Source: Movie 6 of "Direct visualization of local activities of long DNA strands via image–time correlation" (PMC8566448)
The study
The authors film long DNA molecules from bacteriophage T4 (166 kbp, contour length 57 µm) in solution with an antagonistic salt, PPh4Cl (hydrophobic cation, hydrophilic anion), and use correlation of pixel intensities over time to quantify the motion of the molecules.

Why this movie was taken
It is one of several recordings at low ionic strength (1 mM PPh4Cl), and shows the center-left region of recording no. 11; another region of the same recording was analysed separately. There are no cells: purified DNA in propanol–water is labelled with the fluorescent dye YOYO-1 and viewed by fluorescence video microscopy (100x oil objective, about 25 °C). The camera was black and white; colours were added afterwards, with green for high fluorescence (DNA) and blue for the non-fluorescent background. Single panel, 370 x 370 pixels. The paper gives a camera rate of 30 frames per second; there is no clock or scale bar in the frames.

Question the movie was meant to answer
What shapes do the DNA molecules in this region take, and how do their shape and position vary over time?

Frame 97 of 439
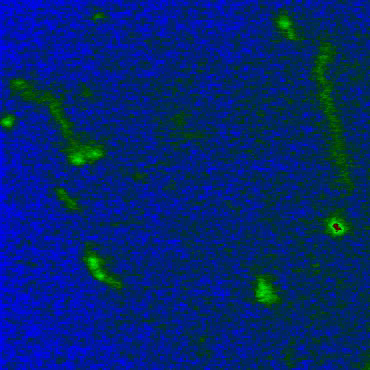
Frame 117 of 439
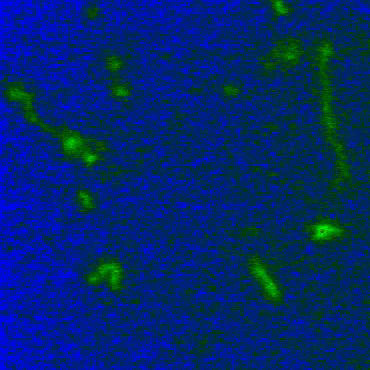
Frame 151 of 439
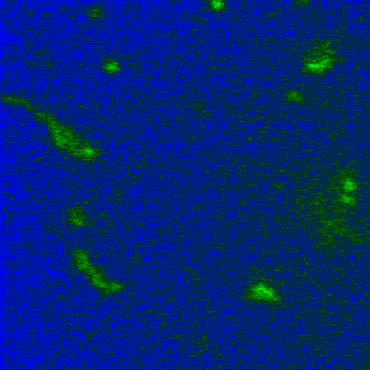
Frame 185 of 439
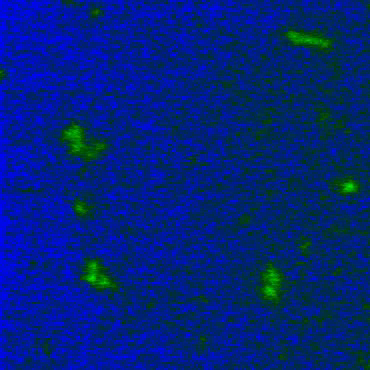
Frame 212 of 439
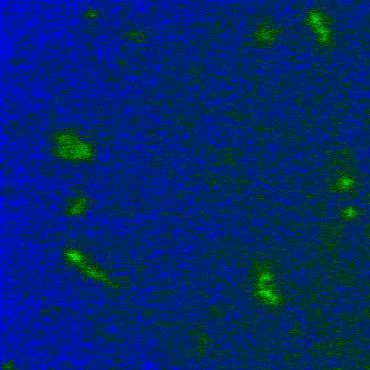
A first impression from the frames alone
One pinned site seems to lose DNA in several steps over many seconds. Frames: the lower end of the upper strand at frame 1 and of the broad molecule at frame 439 lie at nearly the same place. From that site a compact lobe separates by frame 97, the outer strand parts between frames 163 and 185, a side lobe at frame 226 is a detached faint spot at frame 238, and faint branch material is gone after frames 301-323. The outline goes from a long strand to a branched body to a short rod. Inference: the anchor holds a folded or multi-molecule tangle that sheds pieces by light-induced breakage, unbinding or disentanglement. Bleaching and slack folding could mimic part of this.

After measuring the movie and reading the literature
Stuck DNA loses pieces in three steps
A dyed virus-DNA body stuck to one spot lost about half its visible glow, with three of four suspected departures holding up and the fourth traced to a neighbouring molecule; light-induced cutting is the likeliest cause but was not tested.

What is missing comes first. No lamp-off or antioxidant control exists in these files, so the cause of the losses cannot be tested. The strand also runs off the image, so the mass balance cannot be fully closed.

A dyed phage-DNA body sits at the upper left, held by its lower end, which moves only a few pixels throughout. Its in-frame signal falls from about 135k to 60k, while an isolated molecule loses about 10%. Of the four departures listed, three survive checking. At frames 84-87 a lobe peels off; the body drops about 21k and the lobe carries 17-22k, though a box around the whole region falls only 8k. At frame 168 the strand parts, a thin link lingers to about 176, and the outer part recoils out of view; the body drops about 34k with no such drop in controls. This is the firmest event. At about 303 a faint branch leaves and the body is about 11% dimmer afterwards, but an earlier downward drift could account for that fall, so this is the weakest.

The fourth fails. The spot at frame 238 comes from a smaller molecule below, which falls from 18k to 10.5k as a 6.7k spot leaves. The bright body beside the anchor at 290-323 is also a neighbour: it let go whole near 246-249 and drifted past, dimming from 44k to 32k. A further 15k fall near frame 125 has no departing body and probably reflects the image edge.

Cutting of dyed DNA by the imaging light is the likeliest cause, at about 60% for at least the parting at 168. Only that one of the three events looks like a mid-strand break; the others could be loose strands slipping off, and a neighbour did unpin whole. Two of three independent movies opened (2 and 7) show anchored DNA parting; Movie 2's junction falls from 94k to about 43k, but merging confounds it and its reference body also lost DNA.

PMC5561226, from an overlapping group, filmed light-induced breaks in the same DNA with the same dye. The source paper shows this object in Fig 10 only as a 'folded' strand with a correlation curve, and describes disconnection in other movies. What remains new is a description of repeated losses from one anchored body, in one recording. Release by contact with the passing molecule rests on one blurred encounter and is unlikely to be shown from this movie.

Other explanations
(1) Unbinding or disentanglement without breakage as the main cause: about 33%. FOR: lower-left molecule leaves whole at 246-249, under 1k remaining; event 1 peels off sideways while the main strand stays continuous; event 4 coincides with contact. AGAINST: mid-strand gap and recoil in event 2; splitting of the small molecule.
(2) Bleaching, slack folding or edge loss only: about 7%. FOR: strand runs off the left edge; -15k near 125 without a departure; box totals decline gradually; pre-contact drift could cover event 4. AGAINST: control loses only about 10%, event 2 is abrupt, departing bodies are seen, and the lower-right signal changes little with shape.
(3) Neighbours mistaken for shed pieces: established for event 3 and the bright body of event 4; not for events 1 and 2.

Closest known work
Nearest: PMC5561226 (opened at passages): same T4 DNA supplier and YOYO-1, shares author Yue Ma; films light-induced double-strand breaks of single T4 molecules and times the first break. Differs: 2-mercaptoethanol present, no propanol or PPh4Cl, no surface-held body losing pieces repeatedly. PMC8566448 (source, opened): same recording; names disconnection in other movies. Left as new: only the description of several losses from this one anchored body. PMC5687005 (YOYO-1 bleaching): search result only, not opened.

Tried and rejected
First photometry used centres read from titled sheets, about 25 px too low, and gave false dropouts; redone with true coordinates (a check replaced by 18). Whole-box totals fell more smoothly and gave only -8k across event 1; they include passing bodies and lose or gain strand at the edge. Low-threshold tracking merged the lobe and passing body with the main body; a higher threshold fixed this. Extrapolating the pre-contact drift (51.6k against 60k measured) does not support a step at event 4. Movie 2: junction 94k to about 43k, but with merging, and the reference body first lost DNA itself (49k to 28k) and then fell 28k to 25k. Movie 7 left-anchor photometry was confounded by neighbours after frame 175; only the visible parting is used.

